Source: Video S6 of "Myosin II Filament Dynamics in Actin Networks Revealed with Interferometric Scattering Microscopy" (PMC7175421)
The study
The authors rebuild a minimal cell cortex in vitro, without cells: actin filaments and muscle myosin II filaments (proteins purified from chicken breast), with the actin tethered to a supported lipid bilayer on glass by a linker protein (HKE). They image it to relate myosin II filament behaviour to the state of the network as ATP levels change.

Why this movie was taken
To examine a network to which fresh ATP is added (100 µM) after its ATP has run low. The chamber is open and ATP is added from above; the moment of addition is not marked in the frames. Imaging is label-free interferometric scattering (iSCAT): there are no fluorescent markers, and grey-level contrast comes from scattered light, with myosin II filaments giving a stronger signal than single actin filaments. Which laser setup and image filtering were used is not stated for this movie. Single panel; printed clock from 0 to 7 s, 80 frames (about 0.1 s apart, inferred). Scale bar 3 µm.

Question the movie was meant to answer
What, if anything, happens to the network and its myosin II filaments when fresh ATP is supplied, and how quickly?

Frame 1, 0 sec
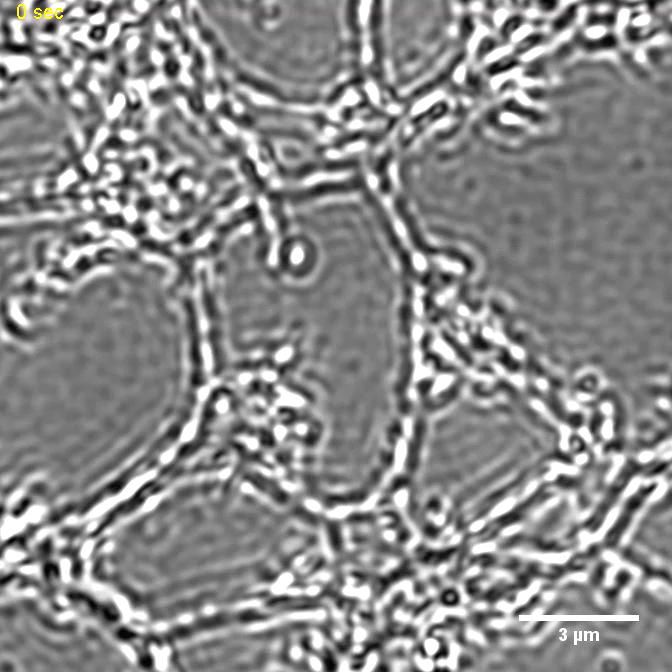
This is a minimal cell cortex built from purified parts: actin filaments held to a fluid supported bilayer by the linker HKE, plus bipolar muscle myosin II filaments whose many heads can grip and slide actin. Each head releases actin when it binds ATP, and hydrolysis re-primes it for another stroke. Plentiful ATP therefore keeps attachments brief, while scarce ATP leaves heads bound for longer, turning motors into crosslinkers that can approach rigor. In the study's companion recording of ATP running down from 100 µM, the layer is still finely spread at about 10 min and has gathered into bundled clusters by about 16 min, so in this preparation large-scale contraction comes as ATP falls. The experiment asks whether 100 µM fresh ATP releases that state, restarts sliding, or both.

The network has already been strongly reorganised. Actomyosin is gathered into bundles, some gently curved, that meet at dense, tangled nodes and enclose micrometre-wide areas of membrane nearly free of scattering material. This is probably the product of such low-ATP contraction, with the bundles now held by slowly detaching, ATP-starved heads. The strongly scattering spots and short rods along bundles and in the nodes are likely myosin II filaments, singly or clustered, though crowded actin and interference fringes prevent identifying each one. A single frame cannot show whether the motors are stalled or the bundles under tension, nor whether ATP has already arrived.

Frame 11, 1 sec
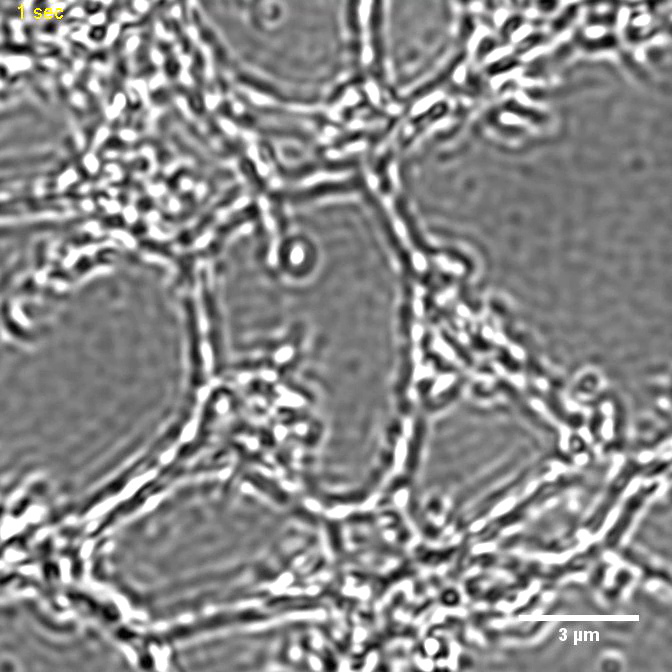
The network stays essentially locked over this first second, as expected if most myosin heads remain bound to actin and act as crosslinkers. Bundles, nodes and the strongly scattering spots, probably myosin II filaments, keep their positions, and even the bundle ending freely inside the central mesh neither swings nor retracts. In gliding assays, muscle myosin with ample ATP moves actin at micrometres per second, so widespread free sliding should have been visible. Stillness alone cannot separate near-rigor heads from motors pulling in balance, but it gives no sign yet that fresh ATP has acted here.

The one hint of mobility is in a small mesh at the lower right, where faint material inside the enclosure rearranges and the adjoining bundle changes shape slightly. A few loosely held filaments are probably fluctuating there; early local release of heads by ATP is possible, but the change is too small to tell.

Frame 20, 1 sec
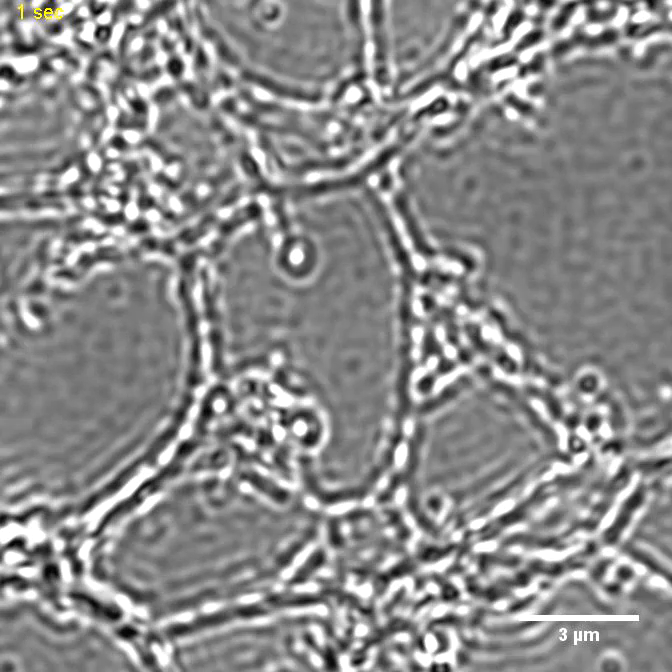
The network leaves its locked state: after three or four more quiet tenths of a second, small shifts begin at scattered sites around the middle of this second, then grow over about half a second into rearrangement nearly everywhere. Protruding filaments at the upper right pull toward their bundle, and the node at the top of the mesh loosens as its lower bundle bends into a smooth arc. At the central mesh's cluster, ragged projections withdraw from around a strongly scattering round body that has sat in the same place since the start, so the cluster's edge now looks rounder because that body is being exposed.

This near-simultaneous onset fits ATP reaching the network and freeing rigor-like heads, which can then cycle. Release alone would loosen the network; drawing in suggests that motors are also pulling, or that stored tension is relaxing as crosslinks let go. Flow from the addition could contribute, but the varied directions and unmoved spots on open membrane argue against simple drift.

Most long bundles still hold, so enough attachments remain to bear load. The lower-right mesh's earlier flicker continues and probably was not an early ATP response.

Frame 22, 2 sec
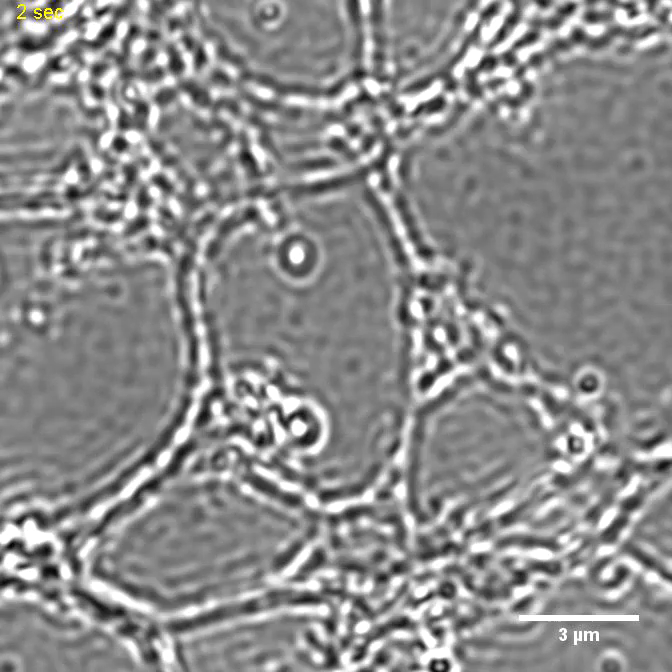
Once released, the network rapidly tightens and takes up slack, while some of its attachments give way. The short bundle projecting into the central mesh pulls back toward the upper wall, leaving the strongly scattering particle beside its tip in place; the bundle was therefore probably held there. Around the small right-hand mesh, the loose projection at the lower corner is drawn into the wall and the left wall straightens. At the right tip, filaments clear from around a fixed, ringed scatterer, so that node looks tighter. By contrast, the mesh's lower bundle becomes more diffuse, as if filaments are coming apart.

The retraction covers roughly half a micrometre in 0.2 s, about 2.5 µm/s. In gliding assays with chicken muscle myosin heads at 30 °C, fitted kinetics imply about 1.4 µm/s for a single filament at 100 µM ATP [PMC4995457]. Several motor units shortening in series, or elastic recoil of bundles freed by head detachment, could supply the rest; both probably contribute. Stationary particles beside moving bundles weaken the flow explanation further.

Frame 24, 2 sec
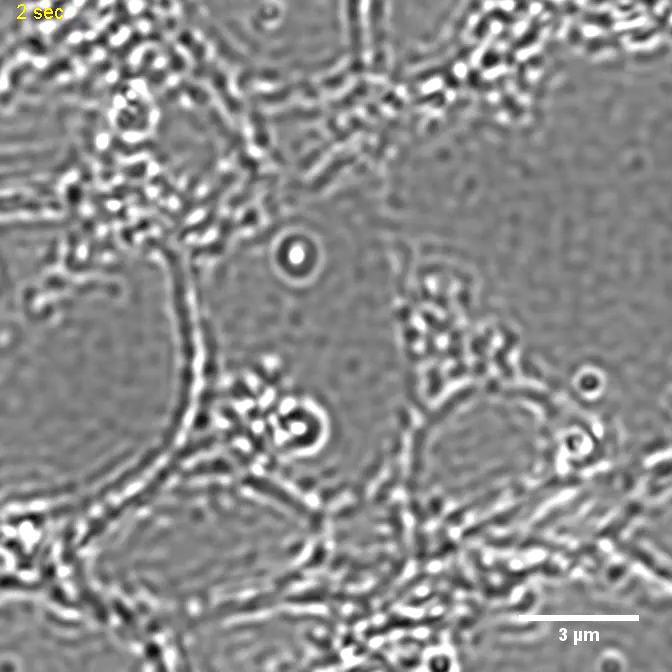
The network is now failing: load-bearing bundles thin, come apart and are lost within a tenth of a second or two. The bundle joining the top node to the cluster above the small right-hand mesh first thins to a tapering strand and separates at its upper end, then its remaining part withdraws toward the cluster, leaving only faint strands. The bridge along the top of the central mesh loses its left connection, and that mesh now opens into the neighbouring bare membrane. The curved corner at its upper left pulls into the adjoining node, and its lower right wall thins and becomes discontinuous.

The visible end of the freed bundle retreats roughly 2 µm in about 0.2 s, near 10 µm/s, well above the 1.4 µm/s or so expected for one actin filament sliding at 100 µM ATP. Stored tension probably helps. Contraction of disordered actomyosin is telescopic, however, with contributions adding along its length [PMC5007339], so motors are not excluded. The cluster also gains no scattering as the bundle vanishes, so part of the bundle probably came apart rather than being reeled in. ATP-freed heads would let overlapping filaments slip; filament breakage is another route, since adding ATP to rigor-bound actin fragments it when cycling heads pull against heads still in rigor [PMC4995457]. The long left bundle survives, so failure is selective, and isolated membrane particles stay fixed, again arguing against flow.

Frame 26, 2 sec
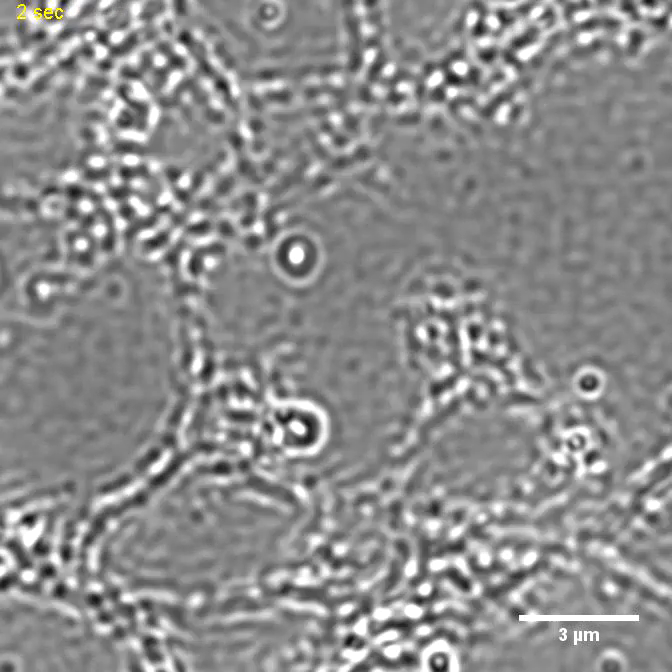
The rupture spreads to bundles that had held, and the network separates into clusters. Around the small right-hand mesh, the left wall first thins, then parts from the lower network, and its upper stretch ends as a free oblique strand hanging from the cluster above. That cluster becomes slightly more compact, though it gains no scattering, and it loses its link to the node at the right tip, where actomyosin keeps coming away from the fixed ringed particle. The lower wall breaks into punctate pieces. The long left bundle, which I had called a survivor, is now thin and beaded in its upper half, while its lower half stays continuous.

Thinning before parting suggests that filaments slip past one another as ATP detaches heads, rather than one clean snap; each lost link probably shifts load onto its neighbours. The beads may be myosin filaments gathering actin around them, although a bundle lifting off the membrane would also change its scattering contrast. Isolated particles remain fixed.

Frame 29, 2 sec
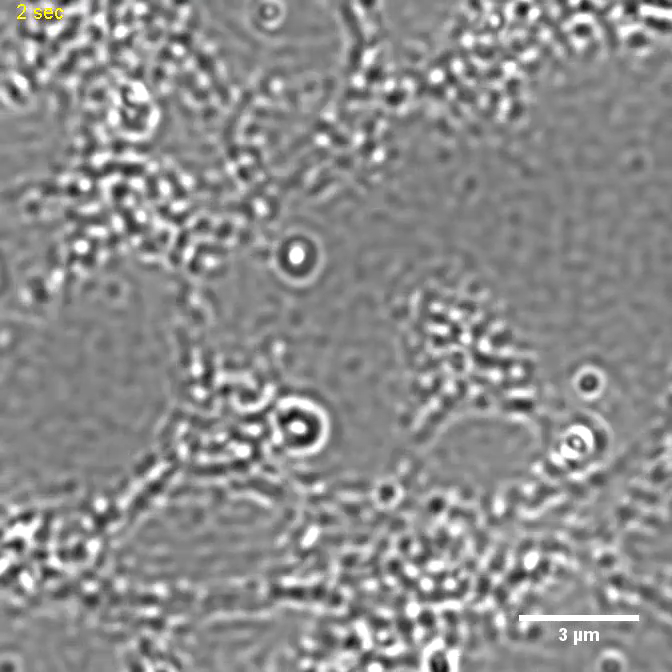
The network is now disassembling as well as recoiling: bundles lose their continuous, aligned structure and the larger clusters turn into loose fields of spots. The long left bundle's upper half breaks into faint fragments; its lower half thins, and the bend that joined it to the lower network disappears. The bottom network and upper-left node change from fibrous to granular, while the bundle entering from the top thins and curves, suggesting lost tension.

This fits ATP freeing enough heads for actin filaments to slide out of alignment. The spots are probably myosin filaments or small actomyosin clumps, and cycling motors may be sorting them from actin. Material lifting off the membrane could also make bundles look fainter.

The strand below the right-hand cluster retracts about 0.7 µm in 0.3 s, several times slower than the earlier recoil, so much of the stored tension there is probably spent.

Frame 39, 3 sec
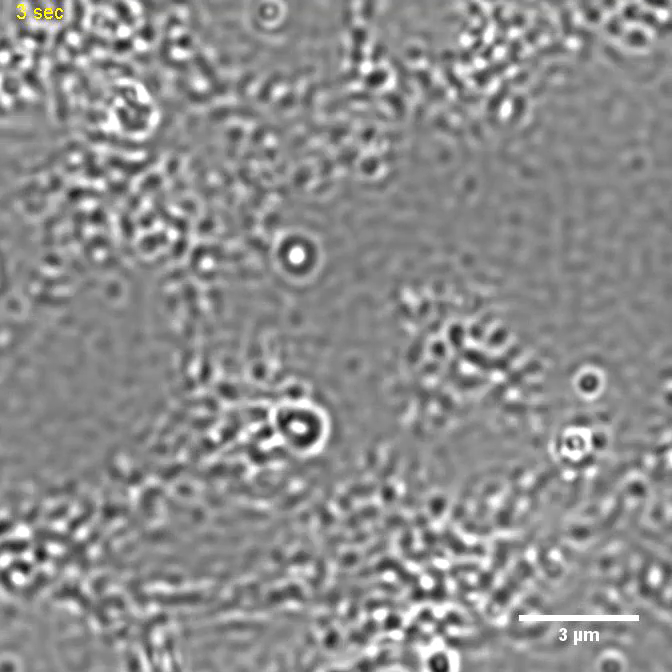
Recoil has given way to slower dissolution: over about a second, the remaining bundles lose alignment and fade largely where they lie, so little tension is probably left to pull them. The diagonal bundle joining the central cluster to the lower-left node thins first, then breaks into scattered spots. The arc beneath the isolated right-hand cluster fades, as does its oblique strand, while the bottom bundle becomes patchy. Faint granular material now occupies the gap between the upper-left and top nodes.

ATP-driven head release probably now outweighs crosslinking, letting filaments slip apart and spread over the fluid bilayer. The isolated cluster loses contrast and frays; it narrows slightly for a few tenths of a second but regains its former extent, so the earlier inward drawing did not become sustained contraction there. Motors may still be cycling. Loss of material from the membrane could also explain the fading, whereas a shift of focus is unlikely because an isolated fixed particle keeps its contrast. The fixed particle at the right tip now stands nearly bare.

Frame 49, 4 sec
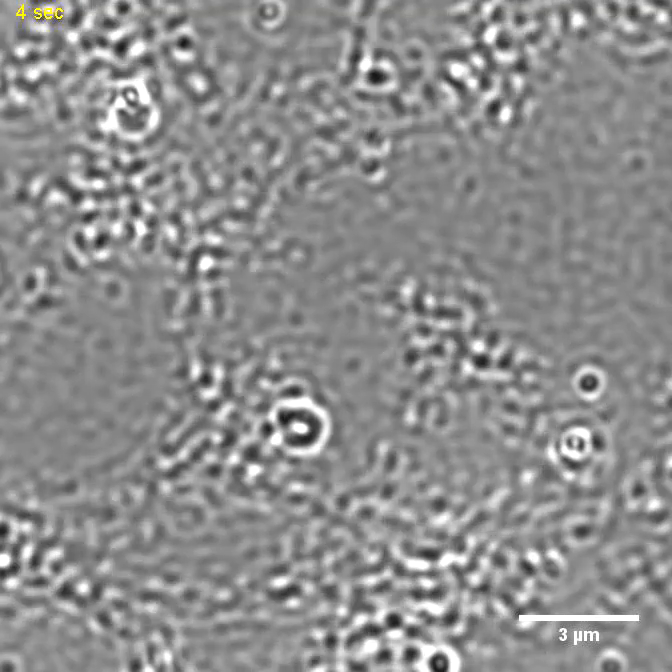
The network stays loosened but is still being remodelled, and thin strands now emerge from the granular clusters. A faint oblique strand forms along the edge between the upper-left and top nodes, while fine streaks become clearer beside the central cluster and in the lower network. These are probably single actin filaments or small bundles, either realigned by cycling motors or simply exposed as thicker material disperses. The last note's "dissolution" was therefore too simple, since some local order returns. The isolated right-hand cluster loses its dense core and spreads into looser patches, further evidence against sustained contraction there.

The strongly scattering particle left behind when the short bundle retracted fades over this second, most steeply in the last two tenths, but a faint spot remains at the same place, while other fixed particles keep their contrast. It has therefore not left the membrane region. A vertical movement on a lateral tether is plausible, since iSCAT contrast depends on height; loss of part of a myosin cluster is possible, but its identity is unknown.

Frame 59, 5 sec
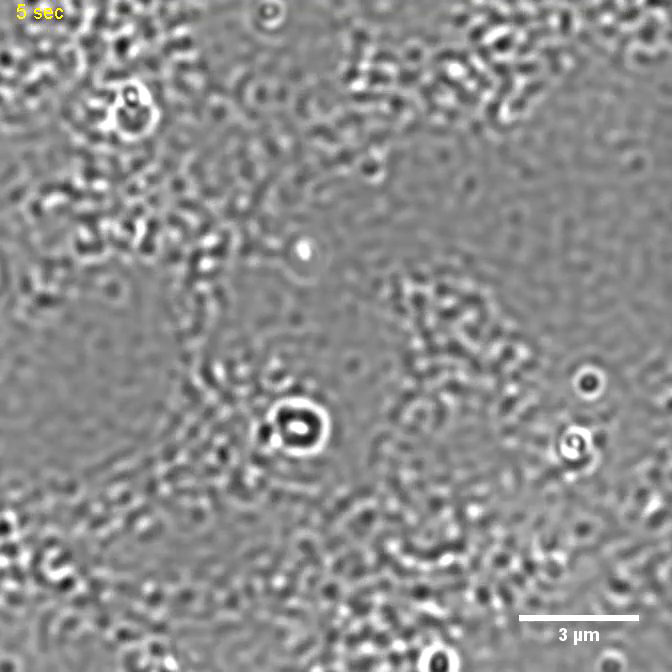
The network keeps dissolving, and the order that seemed to return was short-lived. The stub of the bundle entering from the top breaks into spots, the strand linking the upper-left and top nodes loses continuity, and the streaks beside the central cluster and in the lower network scatter into grains. Filaments are probably sliding and turning past each other as heads bind and release, so alignments form and vanish without building into load-bearing bundles.

The isolated right-hand cluster becomes a paler, more even patch, neither condensing nor dispersing across the bare membrane. HKE tethers and residual crosslinks probably slow its spread, although loss into solution would also lower contrast.

The left-behind particle stays faintly visible in place and slowly begins to regain contrast, which fits a particle held laterally while its height changes. In the last two tenths of a second a strong scatterer flashes up about 0.2 µm away. It could be a second particle, perhaps a myosin filament from solution touching the membrane, or the same particle swinging on its tether; these frames cannot separate the two.

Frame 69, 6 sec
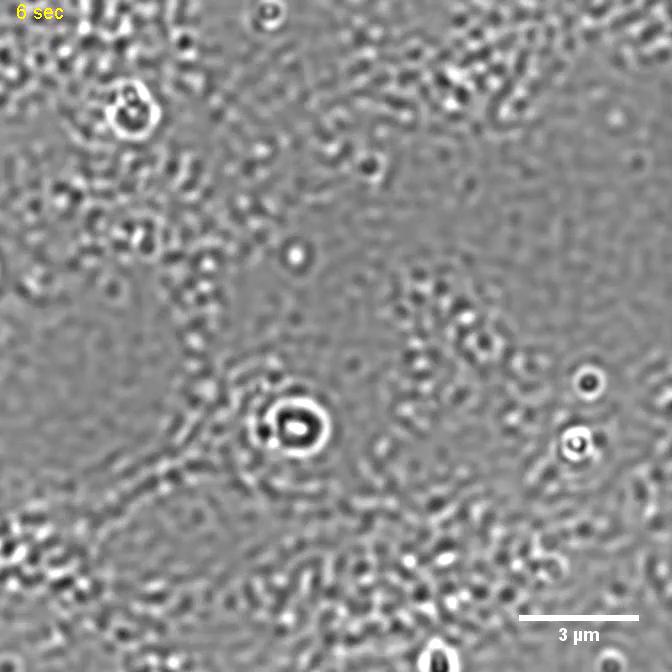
The network is realigning some filaments while other parts keep coming apart. Along the old diagonal between the central cluster and the lower-left node, scattered grains give way to fine, nearly parallel streaks that converge into a slender band. This persists for several tenths of a second, so my statement that alignments vanish without building bundles was too general, though nothing shows that this band bears load. Cycling myosin heads probably slide and align actin still tethered along that route. Steric alignment of freed filaments, or clearing of overlying material, could look similar.

The isolated right-hand cluster does the opposite: a thin strand briefly sharpens along its diagonal, then breaks into spots as the surrounding actomyosin becomes sparser. Bonds there probably still turn over too quickly to hold a bundle. The lower network becomes more strongly punctate, perhaps as myosin gathers or filaments settle onto the membrane; scattering alone cannot distinguish these. The displaced flash beside the left-behind particle lasts only about two tenths of a second in all. The particle is then seen at its original spot and brightens steadily through this second, as expected if it is still held there and its height is changing.

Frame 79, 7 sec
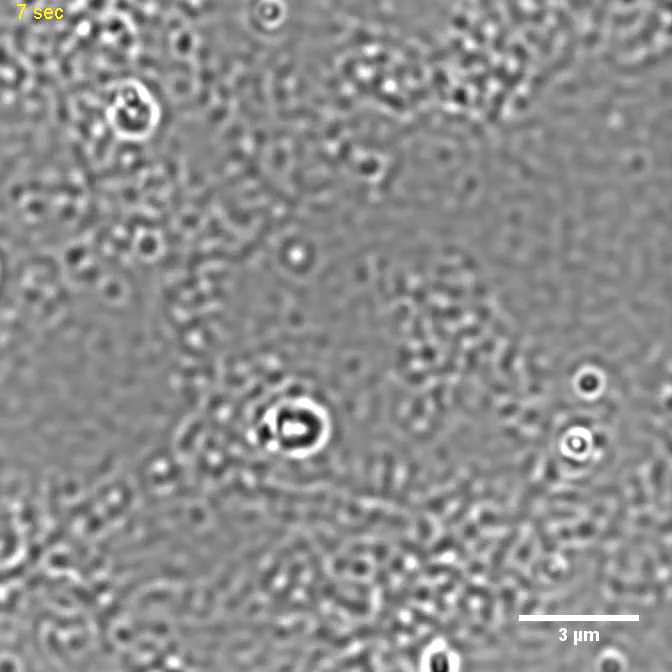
The network ends the movie as a loose, constantly rearranging layer, with bonds lasting long enough to align filaments locally but not to rebuild a stable mesh. The slender band toward the lower-left node holds for a few tenths of a second more, then breaks into spots while that node's scatterers regroup into short curved rods, so it was another transient alignment. Along the upper edge of the lower network, short segments meanwhile line up into a thin strand about 4 µm long, probably one or a few actin filaments slid into register by cycling heads, or settling onto the membrane. The isolated right-hand cluster stays a sparse patch, and spots from the top node spread sideways.

Overall, the quiet network yielded, ruptured and recoiled within about a second, then loosened over several more without sustained contraction. That fits ATP releasing crosslinking myosin heads while some keep cycling. Because the addition is unmarked, the delay after ATP arrival cannot be measured, and loss of material into solution remains possible.

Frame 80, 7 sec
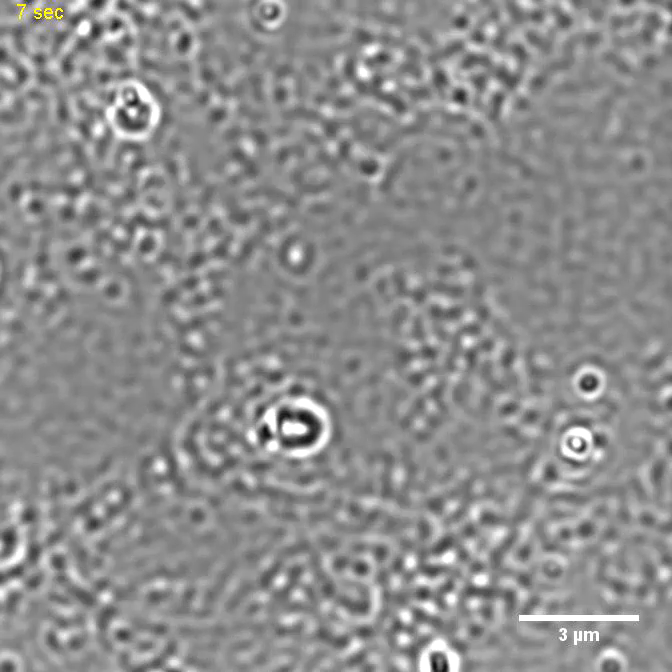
The network keeps exchanging its weak alignments without becoming a stable mesh. The thin strand along the upper edge of the lower network, seen in the last note, loses continuity in its right half while its left part near the central cluster persists. Meanwhile, faint arcs become clearer beneath the top node and along the left margin of the central cluster. These are probably single actin filaments or very thin bundles, bent because they are slack or held at a few points by HKE tethers or myosin. Heads that bind briefly and let go could both align and release them, although thermal motion or small height changes would also make a filament appear or fade.

The isolated right-hand cluster remains sparse and the fixed particles do not move, so neither renewed contraction nor drift is evident. The arcs are too faint and recent to count as rebuilding, and their curvature gives no sign of strong tension, unlike the bundles that recoiled earlier.

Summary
In this purified cortex, bipolar myosin II filaments both pull actin and hold it together. An ATP-starved head stays bound and crosslinks; ATP binding detaches it, and hydrolysis prepares another stroke. HKE holds actin near the fluid bilayer. At clock 0–1 s the mesh of bundles and dense nodes was nearly still, consistent with crosslinking heads, although motors pulling in balance could look the same. From about the middle of clock 1 s, rearrangement grew over half a second from scattered sites to nearly the whole network. During clock 2 s, slack was drawn in, then load-bearing bundles thinned, parted and recoiled or came apart, and nodes became granular. From 3 to 7 s the remaining actomyosin loosened largely in place. Thin strands aligned and broke up within about a second, but no stable mesh or sustained contraction returned. This fits ATP freeing heads while some keep cycling, with stored tension probably helping the fastest movements. Loss of material into solution may also contribute.

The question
Partly answered. The network clearly changes: it is intact at clock 0 s, still mostly connected but tightening early in clock 2 s, ruptured and granular by late clock 2 s, and sparse at 5 and 7 s. Most of the collapse takes about a second; loosening lasts several more. Immobile particles with steady contrast argue against stage drift, simple flow or a focus change. In the study's recording of ATP running down, the contracted network changes little between frames 12 s apart near its end, so such a collapse is not its usual behaviour. Three things stay unresolved. The delay after ATP arrival cannot be measured because the addition is unmarked. Without a buffer-only control, mechanical disturbance from the addition remains possible. Individual myosin II filaments cannot be followed reliably, so their detachment or sliding is inferred from the network.

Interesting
First, one freed bundle's end retreated about 2 µm in 0.2 s, several times the 1.4 µm/s or so implied by gliding-assay kinetics for one filament at 100 µM ATP [PMC4995457]. The starved mesh may therefore store tension. Confidence is low to moderate: timing is coarse, motor units in series add their speeds [PMC5007339], and the bundle thinned as it went, without adding scattering to the cluster, so part of it may have come apart. Laser-cutting bundles before ATP, with faster imaging, would test it.

Second, the isolated right-hand cluster loosened without collapsing or spreading widely: at 7 s it covered roughly its old area, while its scattering had dropped to less than half of its late clock 2 s level. HKE tethers may keep freed actin in place. Confidence is moderate to low, since height changes and loss also alter contrast. Varying HKE density, with labelled actin in TIRF, would test it.

Third, strongly scattering ringed bodies became conspicuous in the central and upper-left clusters around clock 2 s and stayed fixed as actomyosin thinned. The central one sat in the same place from clock 0 s, so it was uncovered rather than delivered with the ATP; the upper-left one is less certain. They could be myosin aggregates with ATP-insensitive heads, left by contraction, or debris. Confidence is low. Two-colour labelling, and myosin cleared of inactive heads, would distinguish these.

